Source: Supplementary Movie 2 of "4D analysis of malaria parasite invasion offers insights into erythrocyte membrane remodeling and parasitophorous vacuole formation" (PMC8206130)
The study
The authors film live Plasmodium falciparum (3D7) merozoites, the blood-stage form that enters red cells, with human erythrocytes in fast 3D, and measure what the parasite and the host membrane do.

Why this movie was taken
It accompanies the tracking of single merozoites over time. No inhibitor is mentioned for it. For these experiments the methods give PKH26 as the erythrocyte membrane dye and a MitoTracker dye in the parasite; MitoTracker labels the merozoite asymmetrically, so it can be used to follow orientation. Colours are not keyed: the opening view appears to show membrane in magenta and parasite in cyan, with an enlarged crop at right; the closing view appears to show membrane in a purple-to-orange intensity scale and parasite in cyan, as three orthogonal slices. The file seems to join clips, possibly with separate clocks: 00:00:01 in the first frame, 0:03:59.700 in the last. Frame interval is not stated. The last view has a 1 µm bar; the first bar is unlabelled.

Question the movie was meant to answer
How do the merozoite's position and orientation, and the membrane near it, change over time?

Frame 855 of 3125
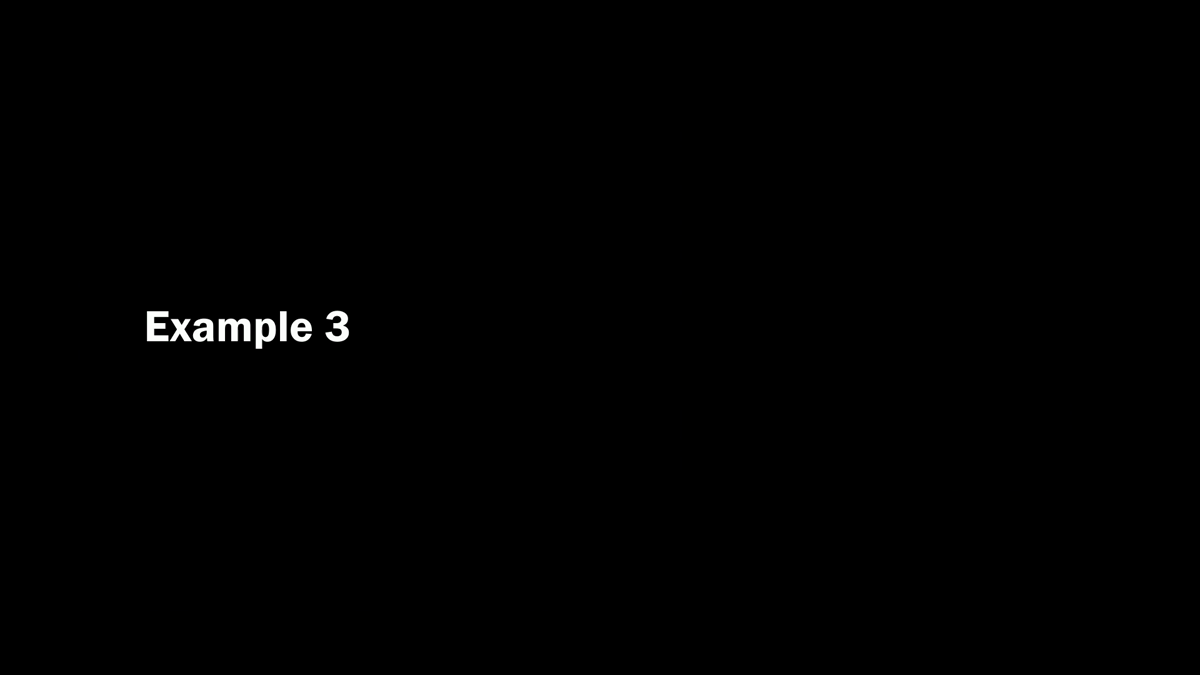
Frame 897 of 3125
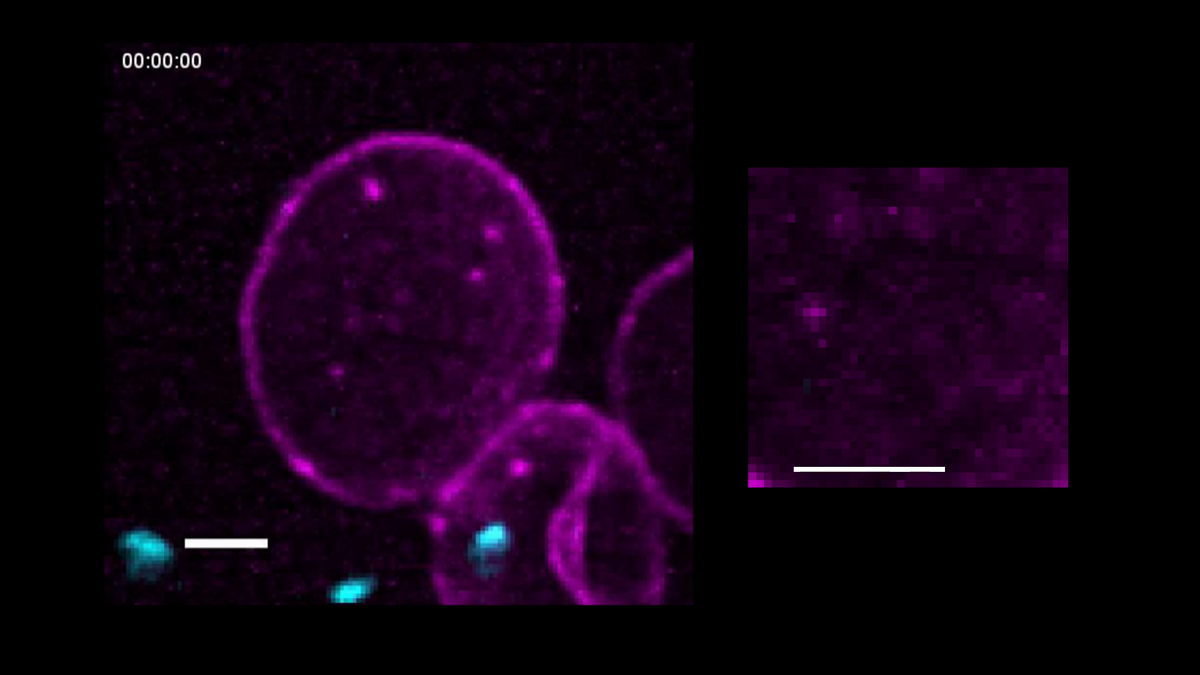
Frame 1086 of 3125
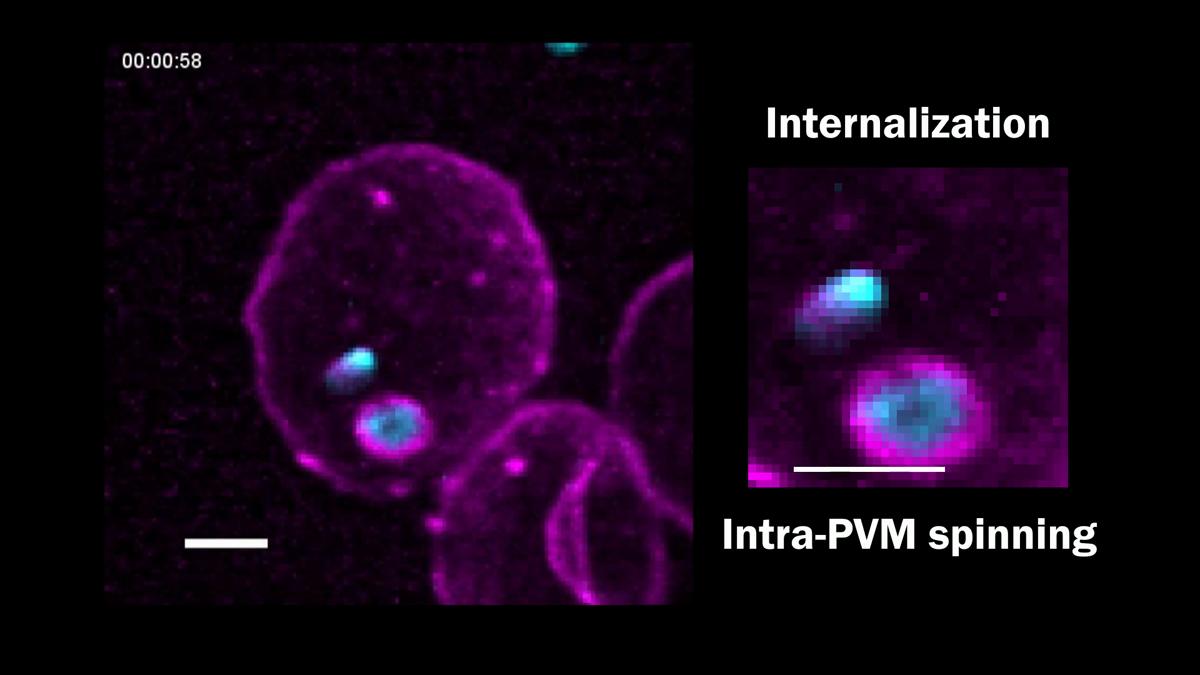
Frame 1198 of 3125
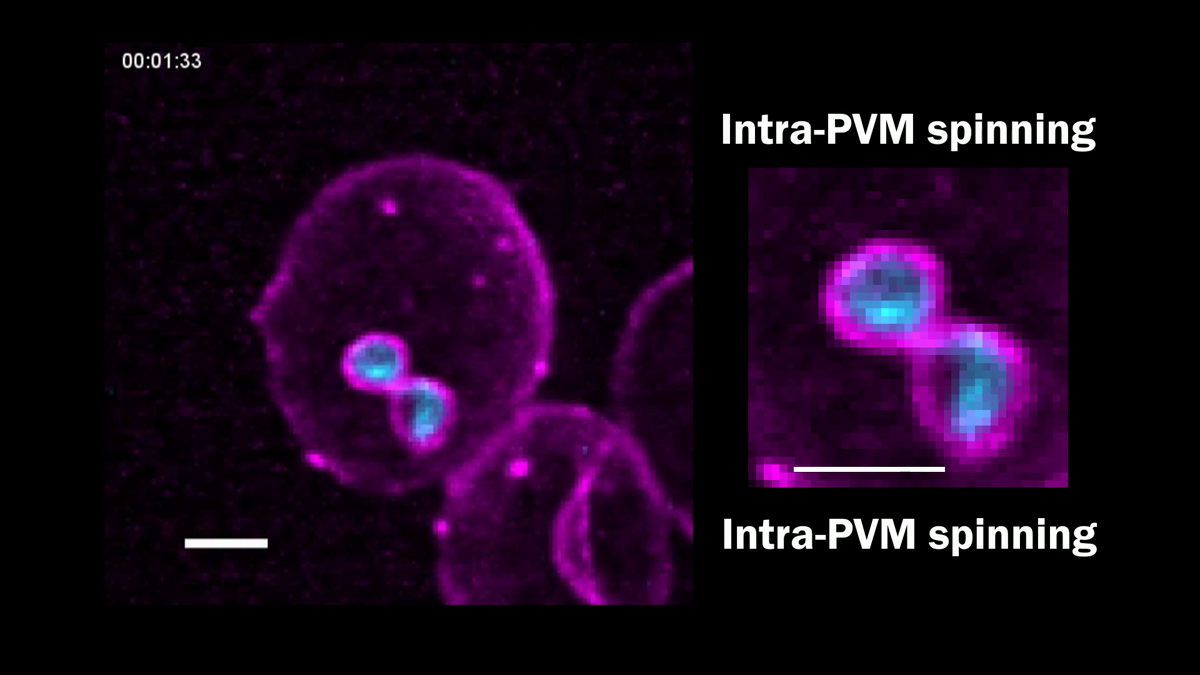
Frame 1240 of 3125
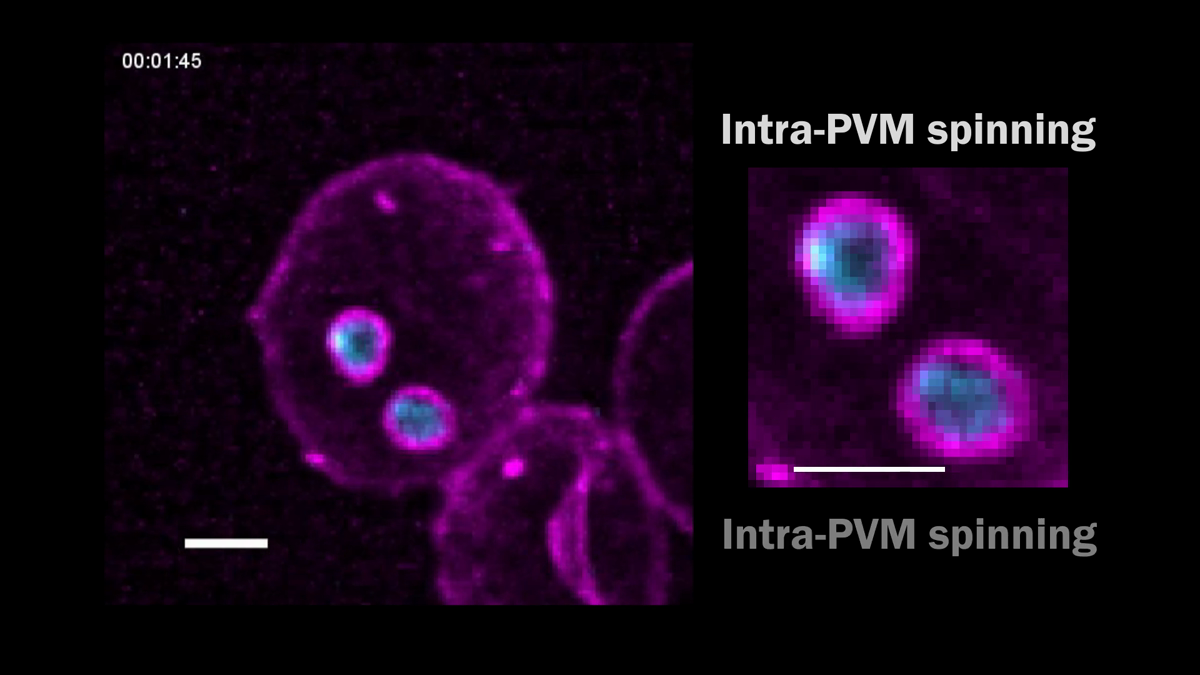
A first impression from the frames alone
A wrapped merozoite keeps its entry orientation for seconds, then turns abruptly. Seen: PKH26 surrounds most of the second merozoite by about 1:02 to 1:04. Its MitoTracker-rich end points the same way at 0:58 and still at 1:17, overlapping bright membrane, and has swung away by 1:19 in the notes and frame 1198. The first-clip parasite shows a shorter hold. Meanwhile the older parasite in the same erythrocyte keeps turning, which argues against a cell-wide or imaging pause. Inference: wrapping and release are separate steps. The junction, or a closing pore at the trailing end, may clamp the parasite until it detaches. If so, the onset of turning could be an optical readout of sealing, which PKH26 alone does not resolve here. A motor that pauses and restarts would look the same.

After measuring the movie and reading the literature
Malaria parasite turns only once entry is nearly finished
In 4 of 4 red-cell entries that could be measured, the malaria parasite kept roughly its entry direction for several seconds after a membrane ring appeared around it and then turned; in the clearest case about half of that wait was entry still being completed, and the cause of the rest is untested.

First, what cannot be tested: no junction marker, outside dye or motor inhibitor applied after wrapping was imaged here, so nothing below shows why the parasite holds or turns.

When a Plasmodium falciparum merozoite enters a red cell, its mitochondrial dye sits at one end, so its direction can be followed. The first reader saw the second merozoite of clip 3 look wrapped by 1:02-1:04, hold its direction, then swing away by 1:19, and proposed that a closing pore clamps it until it seals.

The sequence is there in 4 of 4 entries with measurable angles, three in Movie 2 and one in Movie 3, though two of those turns are weak or reverse. In the reported case the dye end points between 20° and 46° from 1:02 to 1:11, drifts to 69° by 1:15, then reaches 116° at 1:17, 173° at 1:19 and -141° at 1:21. So the turn had begun by 1:17 and a drift preceded it. The older parasite beside it keeps flipping, and frames are distinct, so imaging had not paused.

The weak link is 'wrapped'. PKH26 around the second merozoite almost doubles after the ring appears and levels off at about 1:08-1:11. This is clear in 1 of 3 entries; clip 1 is ambiguous and the other unreadable. In side view the parasite's rear stays at the host surface while the envelope fills out. Orthogonal sections agree only loosely, since open ends also appear later. The authors label most of the hold 'Internalization', but their change of label matches my turn in 1 of 3 and precedes it by about 3-6 s in two. Their text places twisting upon completion of internalisation, and Fig. 1g plots a smooth phase followed by oscillation.

A remainder stays unexplained: about 5-7 s from PKH26 plateau to turn in clip 3, and about 4-6 s from the surface-area minimum to the turn in Movie 3 example 1. That is two entries, near the limit of both measures. Against reading it as sealing, the Movie 3 parasite later stays within 44° for about 44 s, after the authors' 'PVM Sealed' label. In Movie 3 example 2 no clear turn was seen after sealing was labelled.

Post-entry spinning is already known (PMC7723409), and in Toxoplasma rotation is thought to aid scission, so turning might even precede sealing. Figures 2-6 were not opened. In short, the sequence is in the source paper; only a possible few-second lag is left, from two entries.

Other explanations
1. Real post-wrapping clamp by a remaining junction or closing pore, released at scission (first reader's idea), about 0.2. For: a 4-7 s remainder in 2 of 4 measured entries; clip 1 ambiguous, first clip 3 parasite unreadable. Test needed (junction marker plus outside dye): not available. Against: in Movie 3 example 1 the parasite, after the authors' 'PVM Sealed' label, stays within 130-174° for about 44 s (123-167 s), so stillness does not show an unsealed pore.

2. Motor pauses and restarts, independent of the junction, about 0.15. For: rest and turning alternate late in Movie 3 example 1. Test needed (inhibitor after wrapping): not available.

3. Imaging pause, repeated frames or cell-wide stop: rejected for clip 3.

4. Turning hidden by projection (spin about the parasite's own axis or towards the viewer): not excluded; 'no turning' means only no reorientation in the image plane. Full 3D vectors were not available.

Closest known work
Nearest: PMC8206130 (source; passages and Fig. 1 opened). Same: steady internalisation, then twisting. Left as new: only a possible 4-7 s lag after wrapping, seen in 2 entries.

PMC7723409 (SUB2, eLife 2020; passages opened): Toxoplasma scission is aided by rotation right after entry (Pavlou 2018), and malaria merozoites have been seen to spin post invasion (Dvorak 1975; Yahata 2012). No lag in the passages read. Pavlou, Dvorak and Yahata were not opened (Pavlou not returned). If twisting drives scission, turning would begin before sealing.

PMC10393984 (P. knowlesi; passages opened): rotation during gliding, not after entry.

PMC13212327 (merozoite review; word search): no passage on post-entry turning returned.

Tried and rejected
Repeated frames: none. Cell-wide pause: rejected. 'Wrapped by 1:02-1:04': PKH26 not level until 1:08-1:11. 'Clip 1 hold is shorter': 10-13 s against 13-15 s, not clearly so. Movie 3 surface area as an independent marker; the first crop missed the vacuole and was redone; the curve fluctuates by several square micrometres and partly recovers after its minimum. Movie 3 example 2: by eye, no clear first turn. Movies 1 and 4: not scorable. Timestamp crops failed in checks. My earlier statement that the authors' label switches exactly at the turn was dropped: true for 1 of 3. Limits: projected angles, threshold-dependent ring coverage, display-scaled intensities, possible spill of parasite signal into the membrane sum.

